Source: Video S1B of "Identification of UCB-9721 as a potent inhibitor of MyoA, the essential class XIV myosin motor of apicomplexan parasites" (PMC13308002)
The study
The authors screened about 50,000 small molecules for effects on the actin-activated ATPase activity of Toxoplasma gondii MyoA (TgMyoA), the motor used in parasite gliding. They then tested the compound UCB-9721 on purified motor, on parasites and on mutant motors.

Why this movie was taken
It is one of a pair of in vitro motility assays, one with vehicle (DMSO) only and this one with 5 µM UCB-9721. No cells are present. Recombinant wild-type TgMyoA is adsorbed to a glass surface and fluorescently labelled actin filaments are added; the bright rods and dots are actin, and the motor is not visible. Single greyscale panel, 640 × 480 pixels. No clock or scale bar is printed; frame interval and pixel size are not given in the text available. The file has 450 frames but only about 150 are distinct, so many are repeats.

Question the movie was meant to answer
How do actin filaments behave on a TgMyoA-coated surface when UCB-9721 is present?

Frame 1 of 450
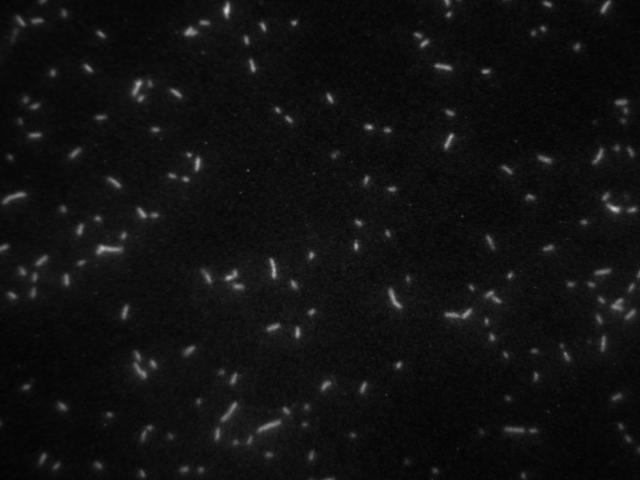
The system is a gliding motor stripped to its core: TgMyoA molecules fixed to glass, fluorescent actin filaments held above them, and 5 µM UCB-9721. In the parasite, MyoA is anchored beneath the plasma membrane and drives actin, coupled to surface adhesins, rearward so that the cell moves forward. Each motor binds actin, swings its short lever arm as it releases phosphate, then lets go once ADP leaves and fresh ATP binds. With the motors immobilised, that same stroke should make the actin slide instead. Filament movement therefore reports whether the drugged motor still produces force: a motor held in a weakly binding state would let filaments drift or detach, one locked onto actin would pin them, and a faster cycle could speed sliding.

At this moment well over a hundred filaments lie flat and in focus along the surface, which suggests that they are held close to it, probably by MyoA itself, though crowding agents or nonspecific sticking could contribute. Most are short rods or dots, with a few longer, gently bent ones, and they point in all directions, as expected from random landing. A single frame cannot show whether the motors are cycling; displacement of these filaments along their own axes will.

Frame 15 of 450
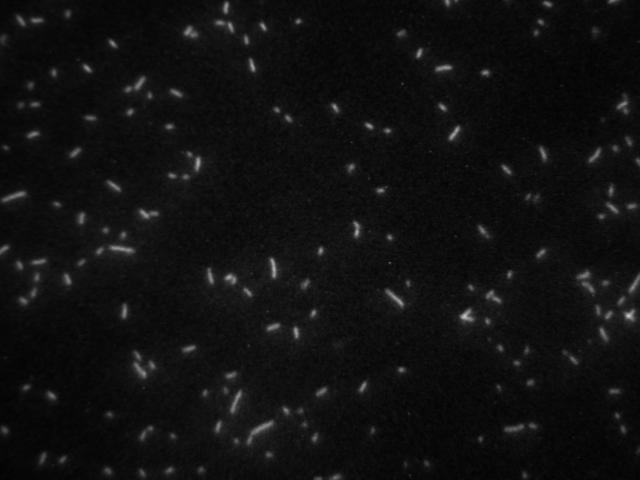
TgMyoA is still cycling and producing force with UCB-9721 present: many filaments slide along their own axes, often by about their own length, stepwise and in the same direction from frame to frame. Neighbouring filaments travel in different or opposite directions, which rules out flow or drift and fits each filament's polarity setting its path. One rod at right of centre slides end-on until it lies across a stationary neighbour, and a long rod on the left moves off a short one.

The response is uneven and slow. Nearly a third of the filaments, including some long ones, barely move; in the paired DMSO movie only a few percent stay put over the same stretch, and moving filaments there go about five times faster per frame. The slowing and most of the stalling therefore go with UCB-9721, provided that motor density and frame rate were matched. Whether held filaments sit on tightly bound or on inactive motors is not visible. One short filament on the right swings back and forth with little net travel, as expected if a single attachment lets it pivot by thermal motion.

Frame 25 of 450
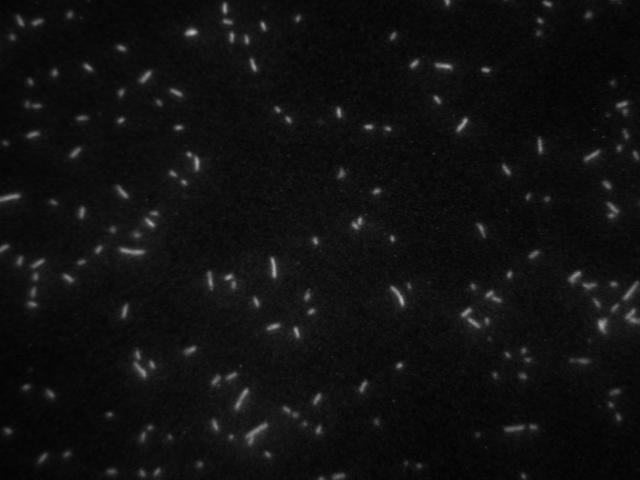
TgMyoA keeps moving actin with UCB-9721 present, and the same filaments continue along their earlier courses, which supports sustained cycling rather than a single stroke. Two long rods on the left advance in opposite directions, while others elsewhere slide end-on by a fraction of their length and one leaves a short neighbour behind. Several filaments of similar length stay put, so the mixture of moving and stalled actin persists; almost all actin keeps sliding in the DMSO movie at this stage, so the mixture belongs to the drugged motor.

The new information is in shape. A long filament right of centre goes from straight to bowed: its lower end stays nearly fixed while its upper part shifts, so probably one segment is held as motors or thermal motion bend the rest. Near the middle, touching filaments that had looked like hooked or jointed objects resolve into pieces. Two separate filaments were already visible at these sites at the start, so this is overlap ending and not severing. Some short filaments keep changing orientation with little travel, consistent with few motor contacts.

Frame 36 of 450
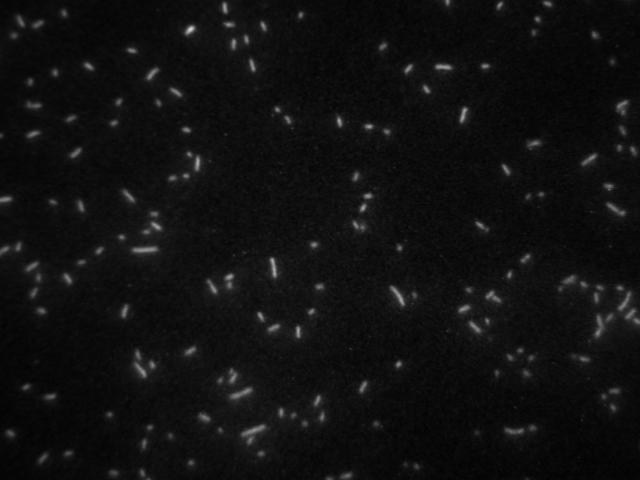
TgMyoA continues to slide actin in the presence of UCB-9721: individual filaments keep to their own headings, and the long curved rod on the left moves forward by about half its length, straightening as it goes. Short filaments at upper centre also advance end-on, while many others stay put, so the moving and stalled populations persist.

The clearest change is turning without travel. A long rod at lower centre, which had advanced by over half its length since the start, now rotates by roughly 45 degrees while its midpoint hardly moves, and an upright one at upper right swings nearly to horizontal. Probably few motors grip each filament at this moment, so off-axis forces or thermal motion turn it about a temporary tether.

The bowed filament right of centre is still curved, with its lower end in place, so the bend has barely begun to relax. In the middle, one piece has moved clear of its neighbour. It had come up from below and slid past, so this is one filament passing another.

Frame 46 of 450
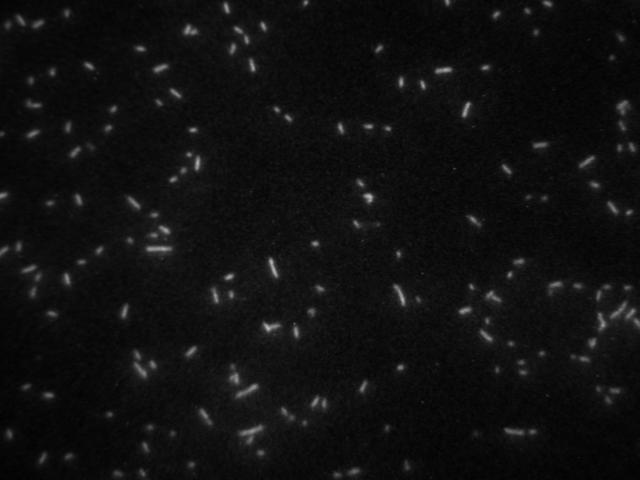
TgMyoA goes on moving actin with UCB-9721 present, and motion remains filament by filament: the long rod on the left advances about half its length along the heading it already had, while a rod at right of centre slides down its axis and a short filament near the right edge covers about its own length the opposite way. Nearby filaments of similar size stay put, so the stalled population shows no obvious release. The bowed filament right of centre straightens partway through and then curves slightly again, so its bend is a reversible strain.

Just below centre, one filament slides end-on into a slower neighbour, and the pair forms a V that persists. This probably means that they lie across or against each other, each gripped by its own motors, rather than joining end to end.

Near the top left, an unusually bright rod opens into two angled pieces, which favours two overlapping filaments parting. At the right edge, a small dot that had been travelling along the side of a long rod slides off past its end, leaving a gap: one filament passing a held one, not a fragment breaking away.

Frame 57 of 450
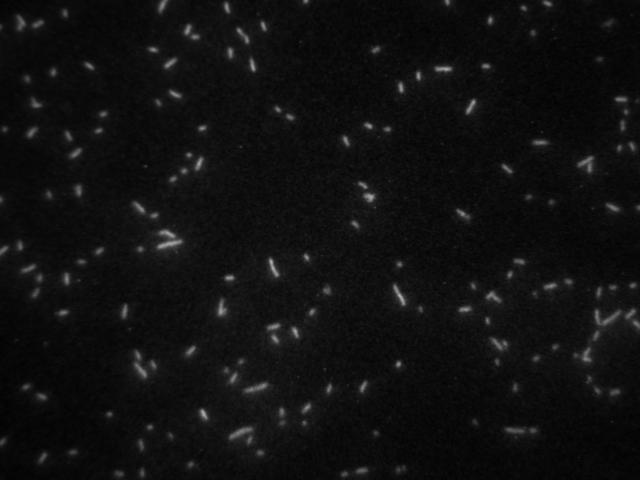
TgMyoA keeps actin moving with UCB-9721 present, and this interval shows what happens when filaments meet. The V just below centre opens into two separate pieces, one sliding out from under or over the other, which supports the earlier view that the filaments had merely crossed. Contacts also form: at right, a short filament moves up against a long rod. These encounters look chance-driven, with each filament following its own motors.

The long rod on the left still advances, but tilts upward until its leading end nears a short neighbour. Its front probably binds new motors off its old line, though a nudge off course is possible.

At lower left, one filament swings flat and then back upright without travelling, so it is probably tethered at one point. A bright cluster nearby spreads into three pieces; these were separate filaments before they bunched, so they have unstacked rather than been cut. Several long rods remain stalled, whereas in the DMSO movie essentially no long filament is, which ties the stalling to UCB-9721.

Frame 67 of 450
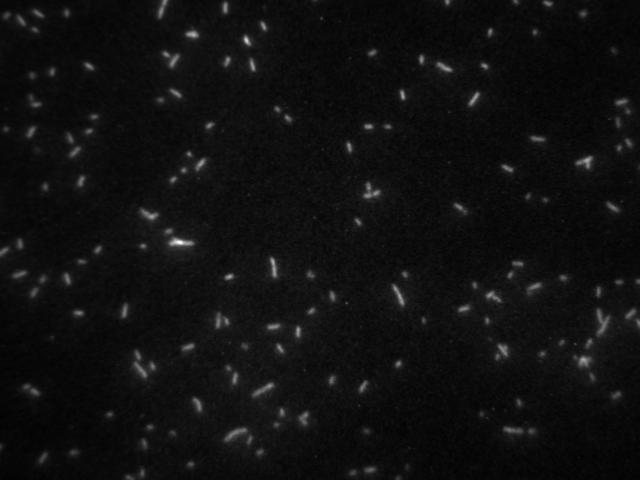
TgMyoA is still driving sliding in UCB-9721, and the collision that was building on the left now plays out. The long rod keeps advancing by roughly half its length while turning back to level, so its earlier tilt was not a lasting change of course. The short filament above it first touches near the front, making a V and then a Y, and swings in until the two lie along each other as one brighter rod. The extra brightness is probably summed fluorescence. Motors steering both filaments, or crowding agents if present, could align them. A dot stays behind; it had been trailing the short filament as a separate piece, so nothing has broken off.

Near the right edge, another long rod keeps the downward heading it has followed from the start and steepens as it reaches an upright neighbour. Left of centre, a compact object opens into a rod and a short piece, two filaments that had come together earlier and now part.

The long rod right of centre and the rod-dot pair below it hardly move, so stalled actin persists beside working motors.

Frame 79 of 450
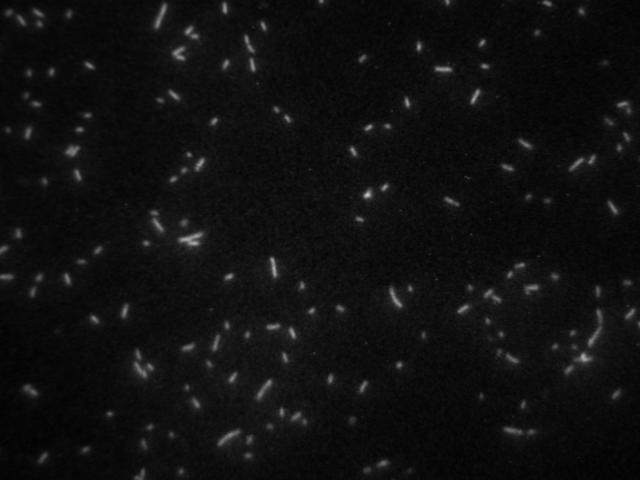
TgMyoA still slides actin in UCB-9721, and this interval shows that filament contacts are mostly temporary. On the left, the bright rod opens at its front into a Y and then into two filaments. The short one comes out along the opposite side of the long rod, having travelled farther in the same direction. This supports summed fluorescence as the cause of the extra brightness, and shows that the alignment was passing, with no lasting bundle.

Left of centre, a rod slides about its own length past a short piece that stays put; they briefly look like one filament. At the right edge, a long rod moves down its axis until it seems to join its neighbour end to end, but such apparent joins may be only overlap.

The long rod at lower centre steepens again with little travel, and the one right of centre bows again, now curving the opposite way from its earlier bend. Both keep behaving as if partly tethered. Mobile and held actin coexist in the proportions seen at the start, so the drugged surface is neither running down nor recovering.

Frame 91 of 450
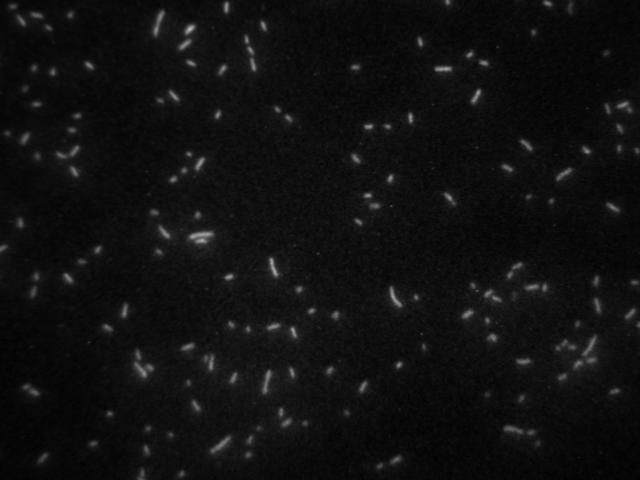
TgMyoA is still sliding actin in UCB-9721, and several filament contacts now come apart. At the right edge, the apparent end-to-end join opens into two rods with a clear gap: the upper one slides away upward while the lower one creeps down, so they had opposite headings and had only overlapped. The compact bright spot near the middle and the V at upper left also separate into pieces, each a pair of filaments that had earlier converged and crossed. A rod near the top becomes two short pieces in line; one of them had slid in over the other before, so this too is passing rather than severing.

The pair on the left needs a qualification: the two filaments have not dispersed. They advance together by nearly half the long rod's length, side by side and slightly bowed. Probably they share the same polarity and are driven at similar speeds, though a weak lateral association could also couple them.

Below centre, an upright rod slides about its own length down to a dot, while the longer one nearby mainly turns steeper. Several long rods remain held, so motor activity persists but stays uneven.

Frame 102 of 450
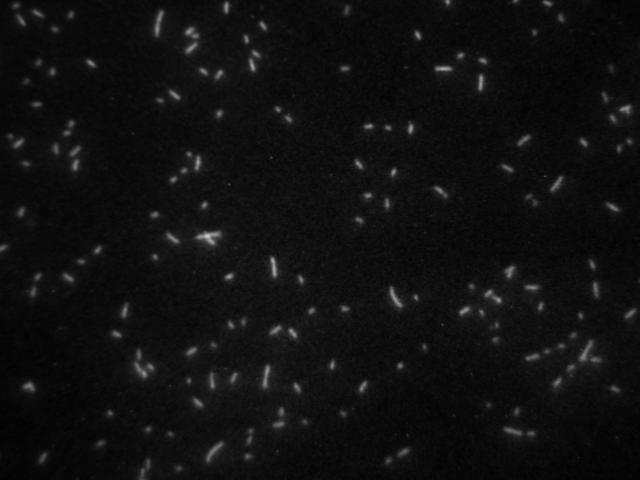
TgMyoA goes on sliding actin in UCB-9721, and the pair on the left now shows how loosely its two filaments are associated. They first advance side by side, then the long rod tilts away and they make a V. The short one ends up lying across the long one. A stable bundle should resist this, so shared polarity and similar speed probably kept them together.

Just below centre, an upright rod slides steadily down its axis by about its own length, while a short piece that had been touching it moves off the opposite way. Opposite headings fit two filaments of opposing polarity better than halves of one freshly severed filament. Near the right edge, two rods instead travel in single file with their gap preserved, as expected of like polarity, or of two fragments of one filament.

At upper right, a rod swings through nearly a right angle with little travel, probably around a single tether. The bowed filament right of centre keeps its shape and place, so held actin persists too.

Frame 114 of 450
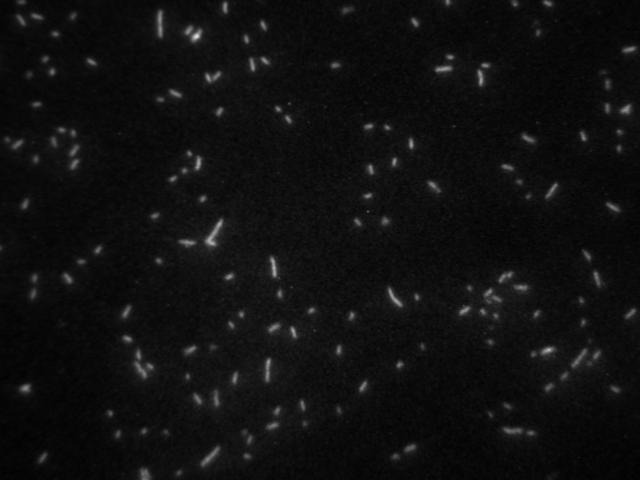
TgMyoA still slides actin in UCB-9721, but the long rod on the left now turns more than it advances. Its tail and the short filament briefly part, then meet again in a V, while the rod steepens steadily by roughly 45 degrees. Probably motors or the crossed filament hold it near its tail as off-axis forces swing the rest. Another short filament slides about its own length toward this V, so motors just behind it are active.

Files of filaments give clearer evidence of order. The two rods near the right edge keep moving up together with their gap intact. At lower right, a long rod and two short pieces shift down-left in line by similar distances, while a neighbour slides the opposite way. The same three appear to have come down from the right edge in this order since early in the movie. Shared polarity explains this, perhaps because the pieces once came from one filament, although no break is visible.

The bowed filament and the upright rod left of centre stay held, while a short filament moves to about its own length below the latter's lower end.

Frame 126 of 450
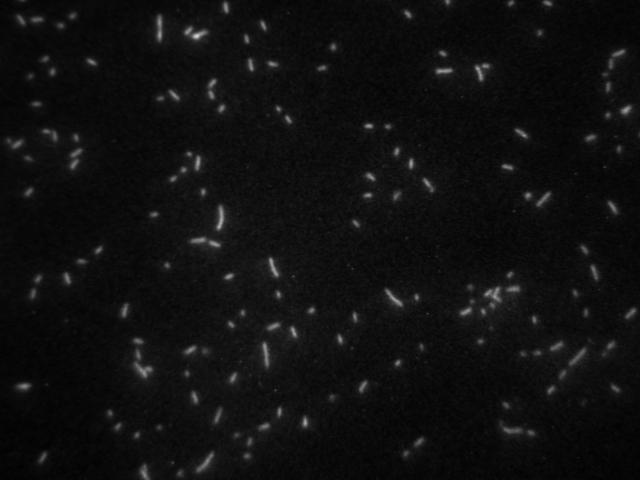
TgMyoA still slides actin in UCB-9721, and the long rod on the left now breaks free of its snag. It pulls its tail off the short filament and advances along its axis by roughly half its length. Its front curves first and the rest swings upright behind it, as expected if motors ahead capture the leading tip and set the path. Any hold near the tail was therefore reversible. The other short filament slides on until its end nearly meets the one left behind.

Right of the field's middle, two short filaments pass in opposite directions while another climbs by about twice its length. This again argues for polarity-directed motion and against flow. A rod just below centre glides up its axis by over half its length.

Sliding can also pause: the file at lower right, moving earlier, barely advances, though the pair near the right edge continues. The held filament right of centre tilts further about its fixed lower end and loses some of its bow, so only that end seems firmly gripped. A pause could mean too few productive motors under the filament, a drug-held motor or surface sticking.

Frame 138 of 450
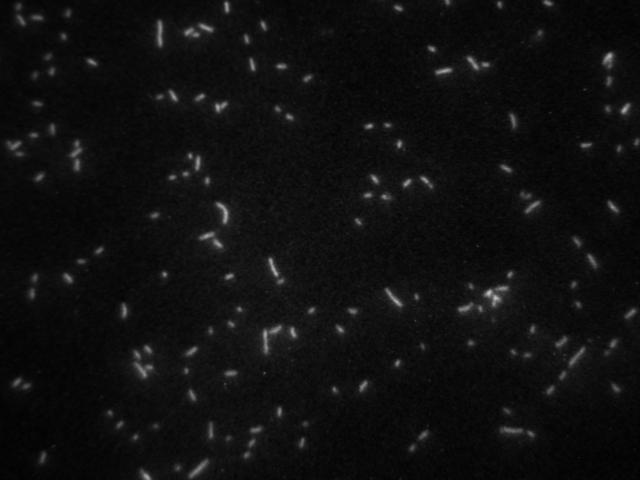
TgMyoA continues to slide actin in UCB-9721, but the long rod that had just broken free on the left now makes little headway. Its tail creeps forward while its front hooks sharply to the side, so the filament ends up strongly curved. Probably motors at the rear keep pushing while the leading part is slowed or captured on a new heading. The bend shows that they can strain actin, though thermal motion may add to it. Just behind, one short filament slides about half its length past the end of its neighbour.

Elsewhere, the rod below centre climbs another half length until its tip meets a short filament, forming a corner. A short filament right of the middle slides more than its own length while its neighbour stays put, and the single-file pair near the right edge keeps advancing.

At upper right, a rod that had mostly pivoted now moves up by nearly its own length as it swings upright, so a filament can pass from pivoting to travelling, probably as more motors engage it. The held filament right of centre is now almost straight but has not moved off, and the lower-right file remains in place, so the earlier pause persists.

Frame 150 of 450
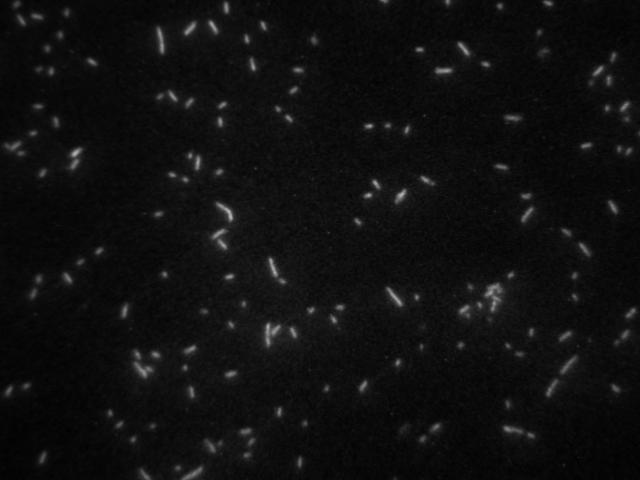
TgMyoA still slides actin in UCB-9721, and the arrest at lower right proves temporary. The file there resumes its earlier down-left course: the long rod advances by up to half its length while the two short pieces ahead close into what looks like one rod, by overlap or joining. At upper right, the rod that had just travelled swings from upright to horizontal within a few frames and then makes little headway, so its engagement with motors was brief.

On the left, the hooked filament hardly advances but its hook partly opens, suggesting stored bend is relaxing. A short neighbour slides nearly its own length into a V. Right of the middle, two short filaments meet and become one brighter rod, probably summed fluorescence again.

A few hazy, out-of-focus filaments also appear, one fading within a few frames; probably these hover above the motors, so some actin is only loosely surface-bound. The filament right of centre stays held, now nearly straight.

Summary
TgMyoA fixed to glass binds actin, strokes and releases it, so the fluorescent filaments slide while the motors stay put. With UCB-9721 present, sliding was visible by frame 15 and continued to frame 150, the last distinct frame; the rest of the file repeats the sequence. Headings differed between neighbours, as expected if filament polarity rather than flow sets direction. Over ten-frame stretches about a third of filaments slid persistently and about a third stayed put, in steady proportions, so activity neither ran down nor recovered. The long rod on the left moved about three of its own lengths by frame 79, then slowed while turning, snagging (frame 114), breaking free (126) and bending sharply (138–150). Many filaments alternated between travel and pauses: the lower-centre rod advanced, turned in place (36), and travelled again, and an upright rod left of centre covered more than eight of its lengths after a slow start. Contacts were temporary: filaments crossed, aligned briefly and parted (57, 79, 91). Apparent breaks that could be traced back were separate filaments parting.

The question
With 5 µM UCB-9721, actin still glides on TgMyoA, but more slowly and less often than with DMSO. Moving filaments cover about 0.9 pixel per frame here and 4.4 in the DMSO movie, roughly a five-fold drop; the authors' captions give 1.1 and 4.5 µm/s. About 35% of filament stretches show sustained sliding, against about 74% with DMSO, and about 31% are stationary, against 3%. Of 159 filaments in frame 1, 36 sites stay occupied throughout; with DMSO, 4 of 175. The compound thus impairs both speed and the fraction moving without abolishing force. A TgMyoA mutant, R249A, is almost wholly stationary, so residual sliding here is real. KNX-002, another TgMyoA inhibitor, also lowers both measures in this assay (PMC10185354). The frame comparison assumes equal frame rates and magnification, and one movie per condition shows no dose dependence. The movie does not show which step of the motor cycle is affected.

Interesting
1. Stalling is selective: some filaments, long and short, never leave while neighbours slide. I am confident that this goes with the compound, since DMSO has almost none; the cause is unknown. TgMyoA is strongly bound for only about 1% of its cycle (PMC10185354), so losing productive heads could leave filaments too few motors to move them. Alternatively, drug-held motors may act as anchors. Compare filament release at high salt, and stalling across motor densities.

2. The held filament right of centre bows one way (1), straightens (15), bows the other way (25–36), straightens (41), bows back (79–114) and ends nearly straight (150). Its lower end hardly moves while its upper end swings. One firm grip plus thermal bending or weak motor tugs probably explains this. Confidence is moderate. Compare bending with and without ATP; thermal bending alone should persist without it.

3. Filaments travel in single file near the right edge (102–138) and at lower right (102–150). The lower-right rod and two short pieces seem to keep their order from about frame 15 and to follow one curved track, pausing at 126–138. They may be old fragments of one filament or unrelated filaments of like polarity; no break is visible. Confidence in the cause is low. Two-colour actin mixtures would help: fragments should match in colour, unrelated filaments often would not.

